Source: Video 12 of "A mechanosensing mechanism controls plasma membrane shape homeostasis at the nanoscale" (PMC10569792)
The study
The authors grow fibroblasts on a fibronectin-coated elastic PDMS sheet, stretch the sheet equally in all directions by 5% for about 3 min, release it so that the cells are compressed, and ask how the plasma membrane responds and which proteins take part.

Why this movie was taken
It is one of a set testing inhibitors of actin-related proteins. The cell is a mouse embryonic fibroblast, IRSp53-null with IRSp53 put back by retroviral infection, treated with 15 µM SMIFH2, a formin inhibitor, for 1 h beforehand. It expresses EGFP carrying a neuromodulin membrane-targeting sequence, which labels the plasma membrane (shown in grey). Live widefield fluorescence, 60× water-dipping objective; the methods give one image every 3 s. Left: whole cell, scale bar 20 µm. Right: magnified view of the red box. A label at top left gives the phase (for example Relaxed, Release); the clock runs from 00:00 to 09:00 min, with about 3 min each relaxed, stretched and released.

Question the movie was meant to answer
With formins inhibited, how does the plasma membrane look before, during and after stretch, and does it change over time after release?

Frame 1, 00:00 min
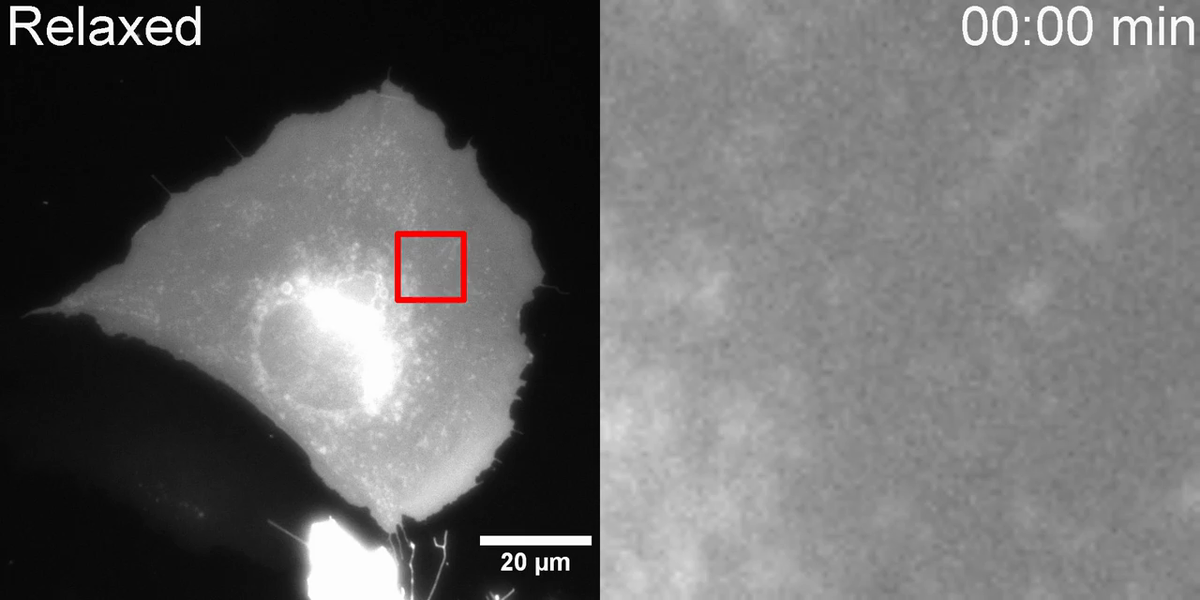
This fibroblast is spread and unstretched, its plasma membrane held over a thin actin cortex and anchored through adhesions to the fibronectin-coated sheet. EGFP with the neuromodulin targeting sequence, which is normally anchored by palmitoylation, reports where membrane lies and brightens where it folds or piles up. The intense label beside the nucleus is probably Golgi and recycling membrane, where this sequence also resides in other cells (PMC6944663), and the surrounding puncta are probably vesicles.

A bilayer can stretch only a few percent, so a 5% strain should draw on membrane reserves, and release should leave surplus area. In earlier work on fibroblasts, that surplus was stored passively as small reservoirs, which cells then flattened within minutes by an active process needing ATP and actin (PMC4490354). The curved-membrane adaptor IRSp53, restored here, can link membrane to actin regulators, including formins, which elongate unbranched filaments. SMIFH2 asks whether formin activity is needed, though it also inhibits some myosins (PMC8121067).

At rest, the membrane in the magnified area is nearly even, with faint, diffuse patches, some perhaps from vesicles beneath it, and two very faint parallel streaks far from the nucleus, probably membrane following cytoskeletal fibres. No crisp bright spots indicate stored folds. The cell remains broadly spread with a few thin filopodia or retraction fibres, so an hour of drug has not collapsed it. The flank between the magnified area and the bright neighbouring cell is already notched, which matters when judging later edge shape.

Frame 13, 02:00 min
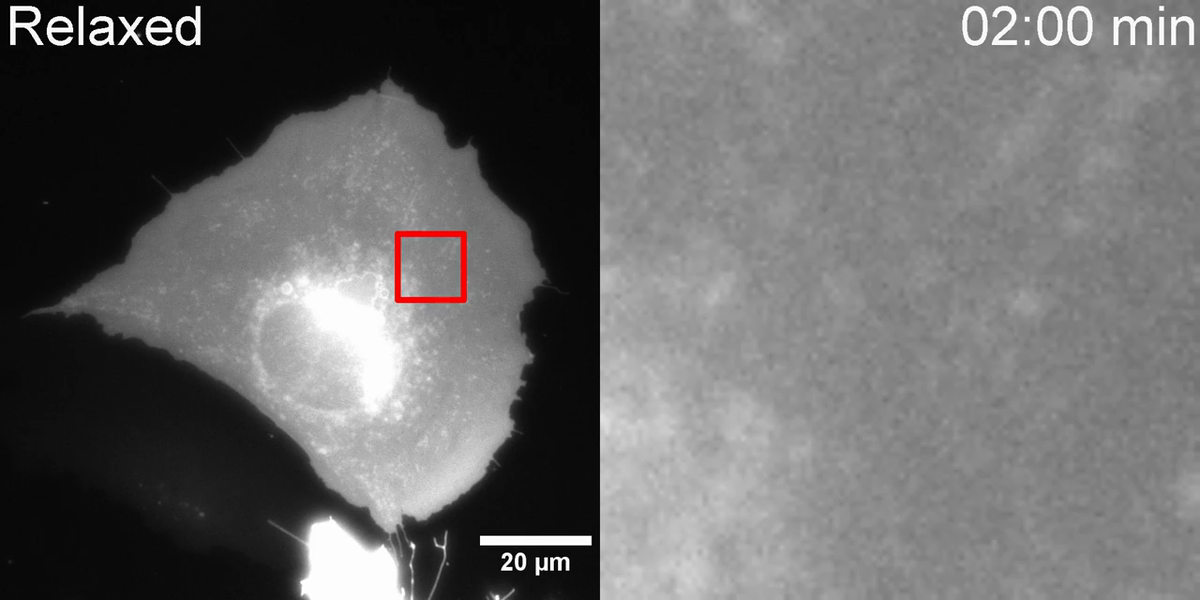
The unstretched cell holds its membrane steady: over two minutes its outline, edge fibres and perinuclear compartment stay put, and no crisp bright spots form in the magnified area. Membrane supply and removal therefore appear close to balance, and the drug-treated cell is not folding its surface spontaneously, so spots that appear after release could more safely be attributed to compression.

The faint patches in that area, densest on the side facing the nucleus, do rearrange slightly from minute to minute while the general pattern persists. This fits out-of-focus vesicles and recycling membrane shifting beneath the surface better than fixed surface folds, though widefield imaging cannot separate the two. With formins inhibited, vesicle motion of this kind could still continue, probably along microtubules. The resting state cannot yet reveal whether formins matter, because there is no surplus membrane to clear.

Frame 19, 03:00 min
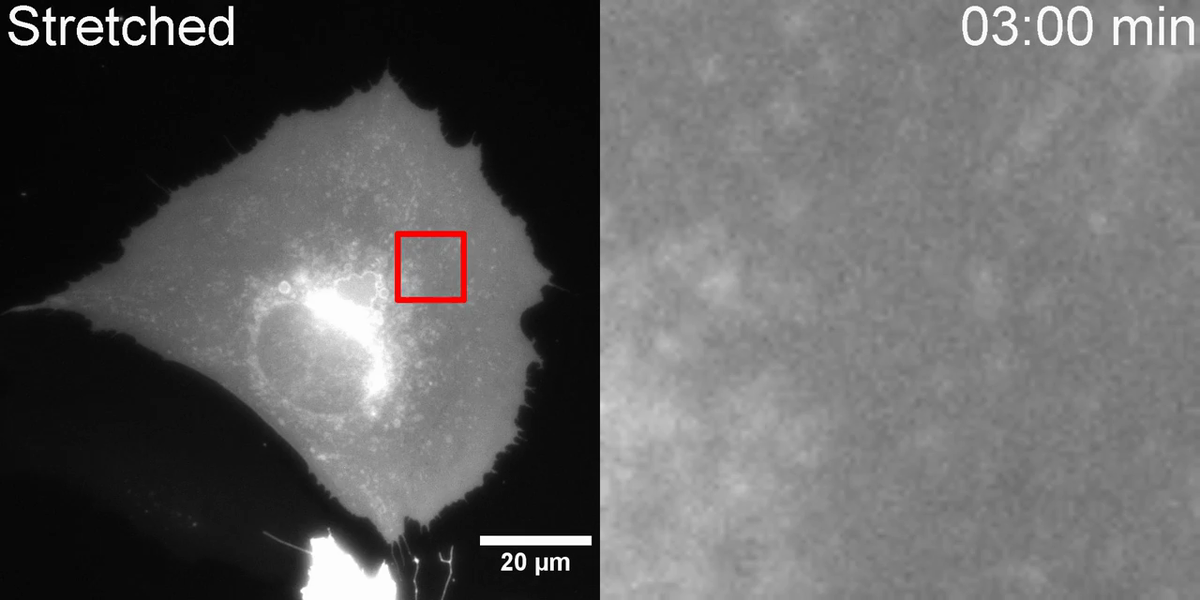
The sheet has now been stretched, and the fibroblast has stretched with it: debris on the sheet has moved apart by about 6% in both directions, and the cell's pointed tips have moved outward to match, so most of its adhesions must have held. The free edge between them did not follow. The footprint is only about 3% larger, against roughly 12% had the whole outline followed the sheet, so the cell met much of the demand by giving up spread area. Smooth stretches of margin have become scalloped, with concave arcs between sharp points, and the notch on the side away from the nucleus has deepened. Probably the points are anchored to fibronectin while the unanchored edge is drawn inward by raised membrane and cortical tension.

The bright band in the lamella nearest the neighbouring cell has faded, but the nucleus and the light outside the cell dim too, so focus or illumination explains this at least as well as thinning. In the magnified area the membrane stays even and the faint patches merely spread apart slightly, without crisp spots. Stretch has therefore not folded the surface here, though small reserves flattening out would be below this resolution.

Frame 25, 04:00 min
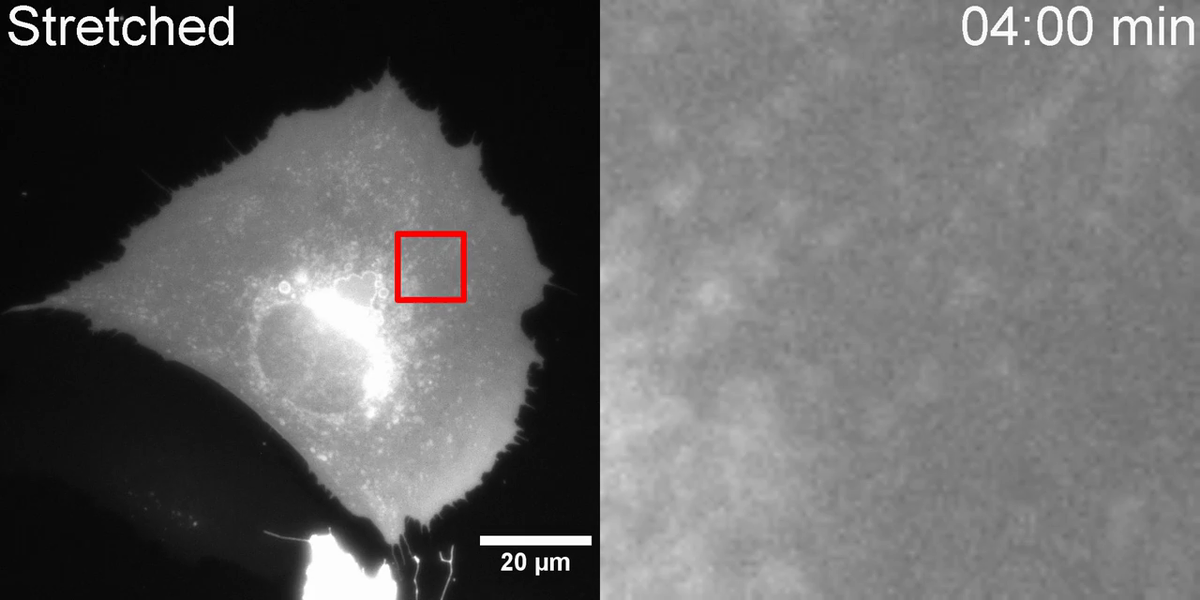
The fibroblast holds its stretched shape under sustained strain. Its tips, scalloped margins and deep notch stay almost exactly where they were, so its adhesions are still bearing the load, and the edge neither retracts further nor spreads back into the concave arcs. The footprint is unchanged between the two views. The edge adjustment was evidently finished by the first stretched view, although this does not show that membrane tension has relaxed.

In the magnified area, diffuse patches rearrange, mainly on the nuclear side, without forming crisp spots, as expected while strain leaves no surplus area to fold. The ring-like compartments beside the nucleus, probably large endosomes or vacuoles, persist, and puncta nearest the neighbouring cell look sharper. Vesicle traffic probably continues, but the whole cell brightens together without a matching change in outline, so a small focus or illumination change could explain the sharpening.

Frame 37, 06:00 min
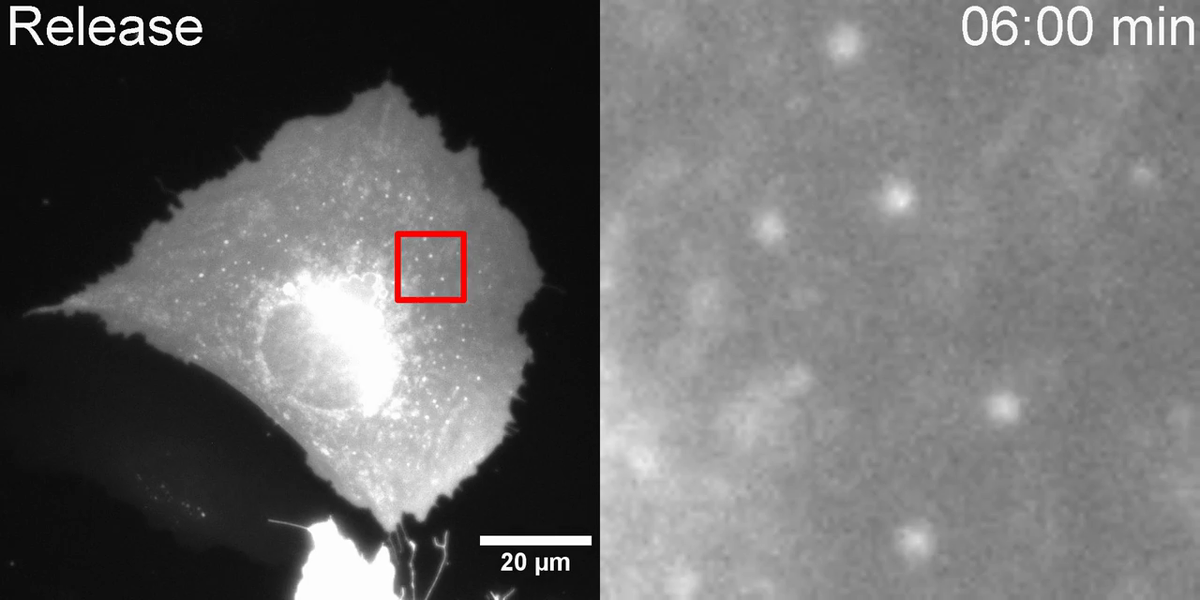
Releasing the sheet compresses the fibroblast, and its plasma membrane now stores surplus area in discrete folds. The magnified area stayed free of crisp spots through the stretch but now holds five compact bright ones plus fainter ones, about 3–4 µm apart. Similar spots dot much of the cell body, where the number of prominent puncta rises about threefold, while the outer lamella has fewer. Because the edge had drawn in under stretch, the returning sheet leaves the cell about 6–7% smaller than when stretched and about 3% smaller than at rest. The bilayer therefore has more area than the cell can spread, and it probably buckles locally where its attachment to the cortex yields. The marker brightens because more membrane is packed into each spot.

These spots form despite SMIFH2, so formin activity appears unnecessary for making them. This fits the passive, mechanical formation found for such reservoirs in other fibroblasts, which needs neither ATP nor intact actin (PMC4490354); whether formins help to flatten them remains open. The brighter, blurrier perinuclear membrane suggests some focus change, but refocused vesicles alone would poorly explain so many new, sharp spots. The edge is still scalloped and set back from its resting line almost all round, so the stretch-induced retraction was not elastic.

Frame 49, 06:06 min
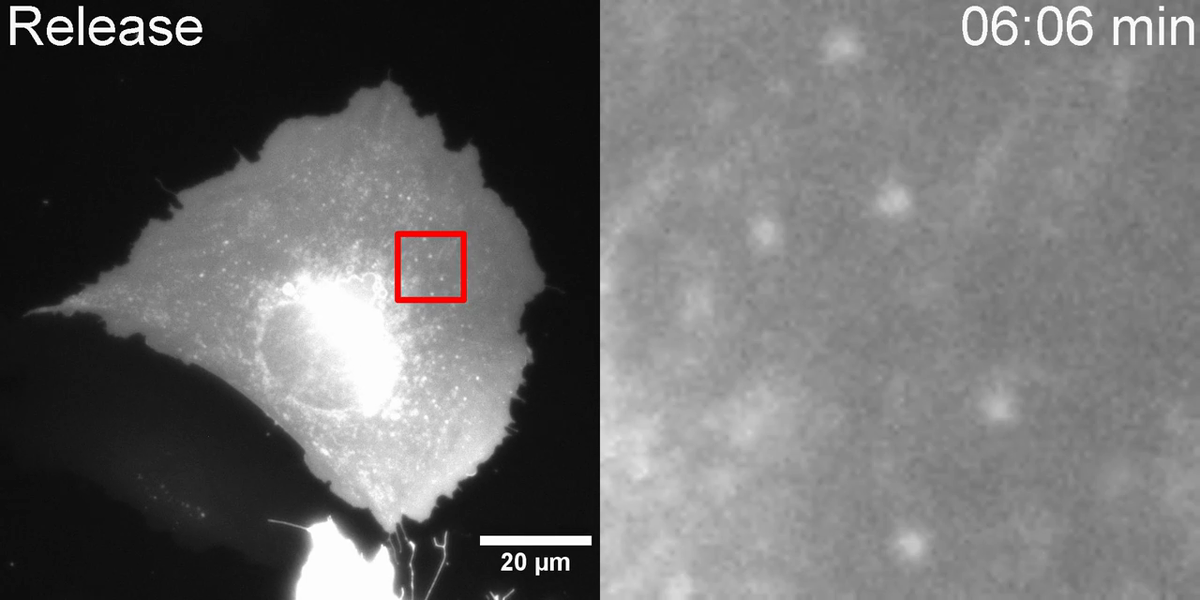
The fibroblast starts to re-spread and to lose its compression folds within seconds of release. In six seconds its footprint grows by about 1.3%, which makes up over a third of the shortfall from rest: the margin creeps outward around most of the cell, serrated stretches smooth over, and a first tiny bright rim appears on the flank toward the neighbouring cell. Probably actin-driven protrusion resumes as compression lowers membrane tension, and reclaiming footprint would itself take up surplus membrane.

Over the same interval the five main spots in the magnified area keep their arrangement, shifting only slightly together, as expected of membrane deformations fixed relative to the cortex rather than freely moving vesicles. All five dim, and a fainter one on the side away from the nucleus fades almost completely. Across the cell body the folds typically lose about a third of their contrast. Shallow folds may flatten first, with their lipid spreading into the adjoining bilayer. A vesicle-like patch near the nucleus keeps its contrast and the outline is no blurrier, so defocus is an unlikely sole cause, but six seconds is too short to say that resorption can finish without formin activity.

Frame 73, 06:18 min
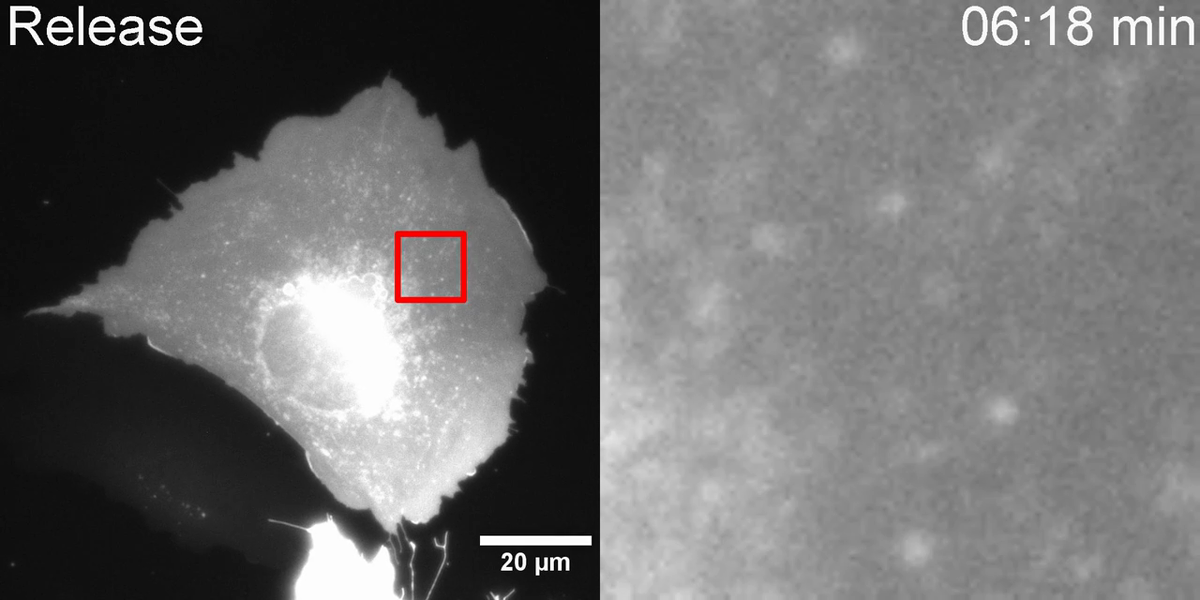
The fibroblast clears its compression folds at different rates from one to the next while it re-spreads. In the magnified area, the nuclear-side member of the close pair stays compact until about 06:15, then spreads into a dim smudge. Its neighbour shrinks and dims more gradually, while the other three main spots remain, though weaker. Across the cell body the folds are typically below half their starting contrast. All hold their places, so they are probably flattening into the surrounding bilayer where they formed rather than moving away. A focus shift should affect such close neighbours alike, so it is now less likely to explain all the fading. Some resorption therefore seems possible with SMIFH2 present.

The cell keeps reclaiming footprint and is now within 1% of its resting area. From about 06:12 thin bright rims mark several stretches of margin between anchored points. On the margin nearest the magnified area the rim brightens as outward movement stops, which suggests membrane ruffling up at an edge that can spread no further. These protrusions are probably built by Arp2/3-driven branched actin, which need not depend on formins. They might take up surplus membrane, but no transfer from the folds is visible.

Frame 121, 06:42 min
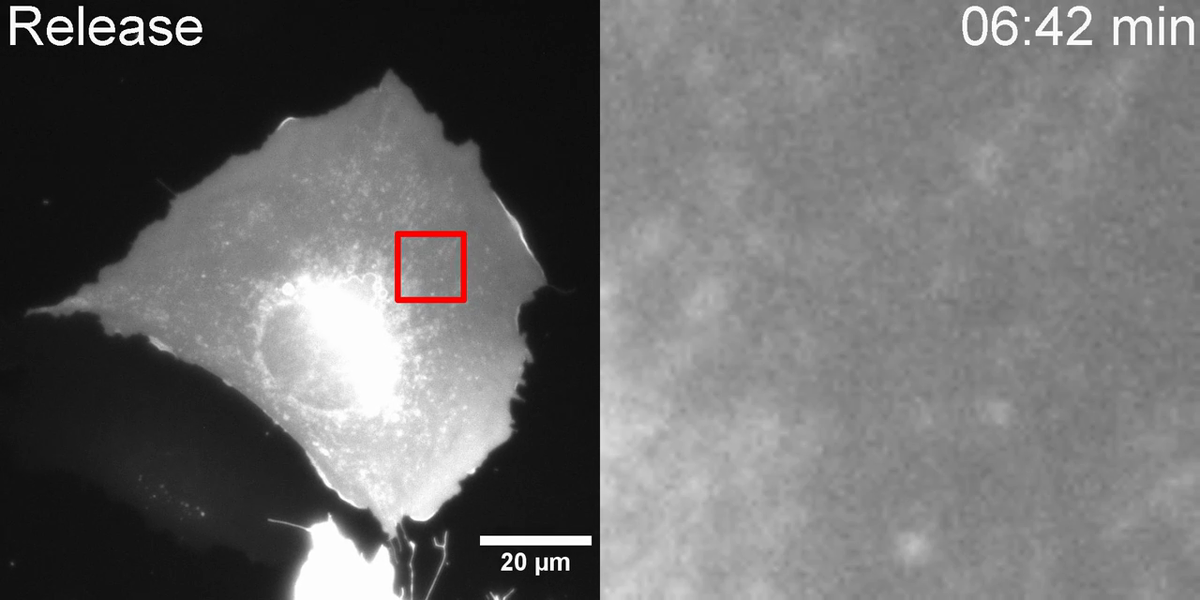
The fibroblast is now flattening most of its compression folds, so clearance proceeds in SMIFH2. In the magnified area, both members of the close pair fade almost to background, the one farther from the nucleus largely between 06:18 and 06:33. The spot farthest from the bright neighbouring cell melts into a faint smudge over a similar time. Of the remaining two, one weakens steadily and the other stays compact. Diffuse patches nearby, probably vesicles, persist with unchanged contrast while the folds vanish, which argues further against defocus as the whole cause. The uneven timing suggests that local cortex or fold shape sets how fast each fold is resorbed, but the label alone cannot tell actin-driven flattening from passive relaxation.

Net re-spreading has nearly stopped: the footprint gains only about 0.3%, and different margins move in opposite directions. The margin nearest the magnified area straightens and draws back slightly as its rim strengthens, as a ruffle folding back would do. The margin across the nearest pointed tip advances to fill its scallop, and a rim appears there by about 06:36 as the advance ends. Bright rims therefore mark ruffling edges more than fast protrusion. Such ruffles, probably Arp2/3-driven, could hold some surplus membrane.

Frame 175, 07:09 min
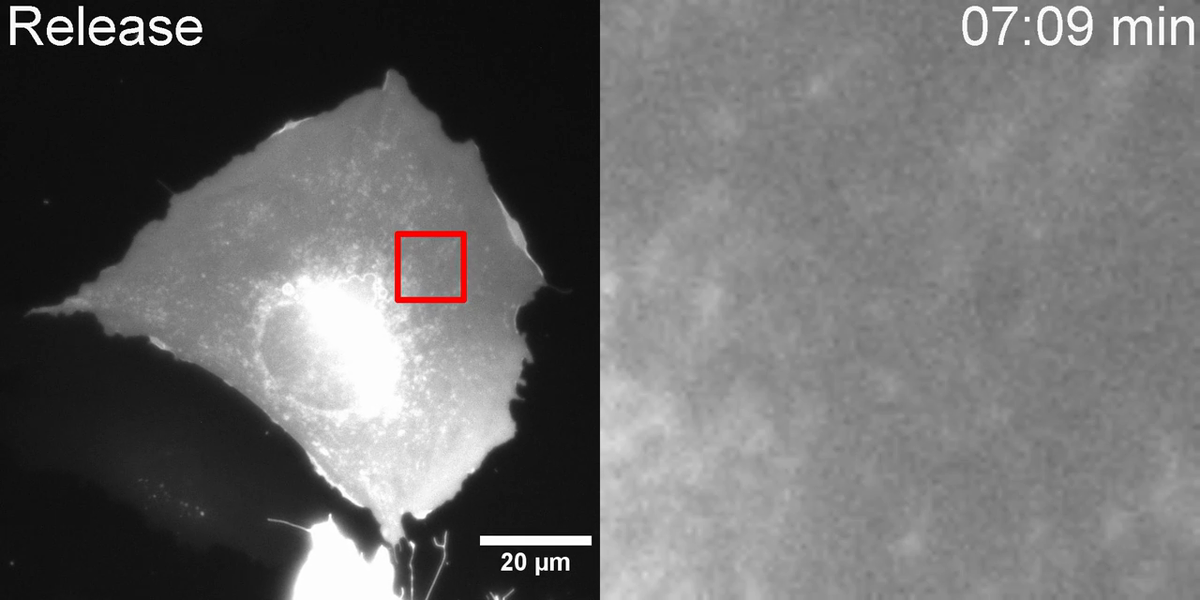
The fibroblast has now flattened nearly all of its release-induced folds, just over a minute after they appeared. In the magnified area the already weakening fold fades close to background by 07:09. The last compact one, nearest the bright neighbouring cell, stays distinct until about 06:51, then dims in place to a faint smudge. Diffuse patches on the nuclear side keep rearranging without fading alike, so local resorption explains this better than defocus. A small bright patch that sharpens late, on the side away from the neighbour, drifts slightly and is more probably a vesicle than a new fold.

Clearance on this timescale argues against a strict need for SMIFH2-sensitive formins. Untreated cells in the same study, a human dermal fibroblast and an IRSp53-overexpressing mouse fibroblast, also clear their folds by about this time, although incomplete inhibition or modest slowing cannot be excluded from single cells. Purely passive relaxation is less likely: a cell given the Arp2/3 inhibitor CK-666 still holds its folds at this time after release, and in other work reservoirs persist without ATP (PMC4490354). Branched actin is the better candidate.

The footprint is back to over 99% of rest, so the cell has regained its spread area as the folds vanished. The rim nearest the magnified area broadens, probably as a ruffle lies back over the lamella, while the flank toward the neighbour stays notched and set back.

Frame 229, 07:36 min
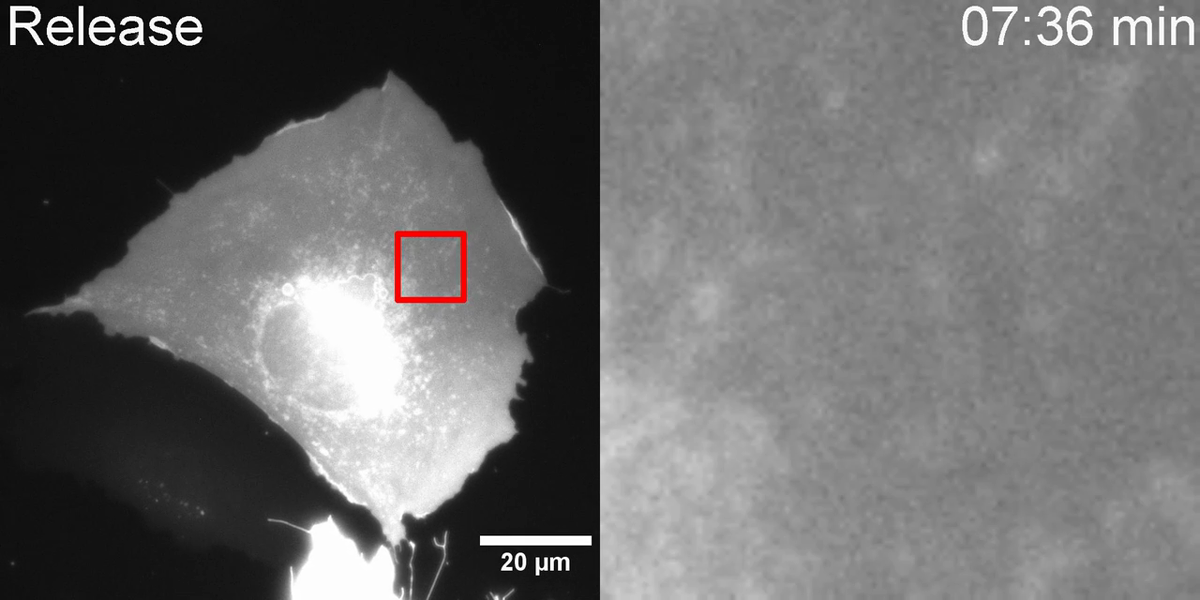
The fibroblast finishes clearing its release-induced folds: the last faint smudge sinks into the background by about 07:30, and the membrane in the magnified area now resembles the resting state. None of the five original folds re-forms, so the flattening looks lasting, with SMIFH2 still unable to block it. Diffuse patches continue to brighten, fade and change shape over seconds, mostly on the nuclear side. One of them, elongated at 07:12, is compact by 07:36. A small spot farther from the nucleus brightens at 07:36 on one of the two faint streaks, at a place where a similar point had flickered between 06:12 and 06:42. These are more probably vesicles or membrane near the surface moving through focus than renewed folding, because compression has already ended.

At the margin nearest the magnified area, the broad bright rim narrows to a thin line while the edge itself starts to creep outward again. Probably the ruffle is flattening and its membrane is spreading back into the lamella, so its earlier thickening was a transient store. The flank toward the neighbouring cell stays notched and set back, although the cell's total footprint is now almost at its resting value.

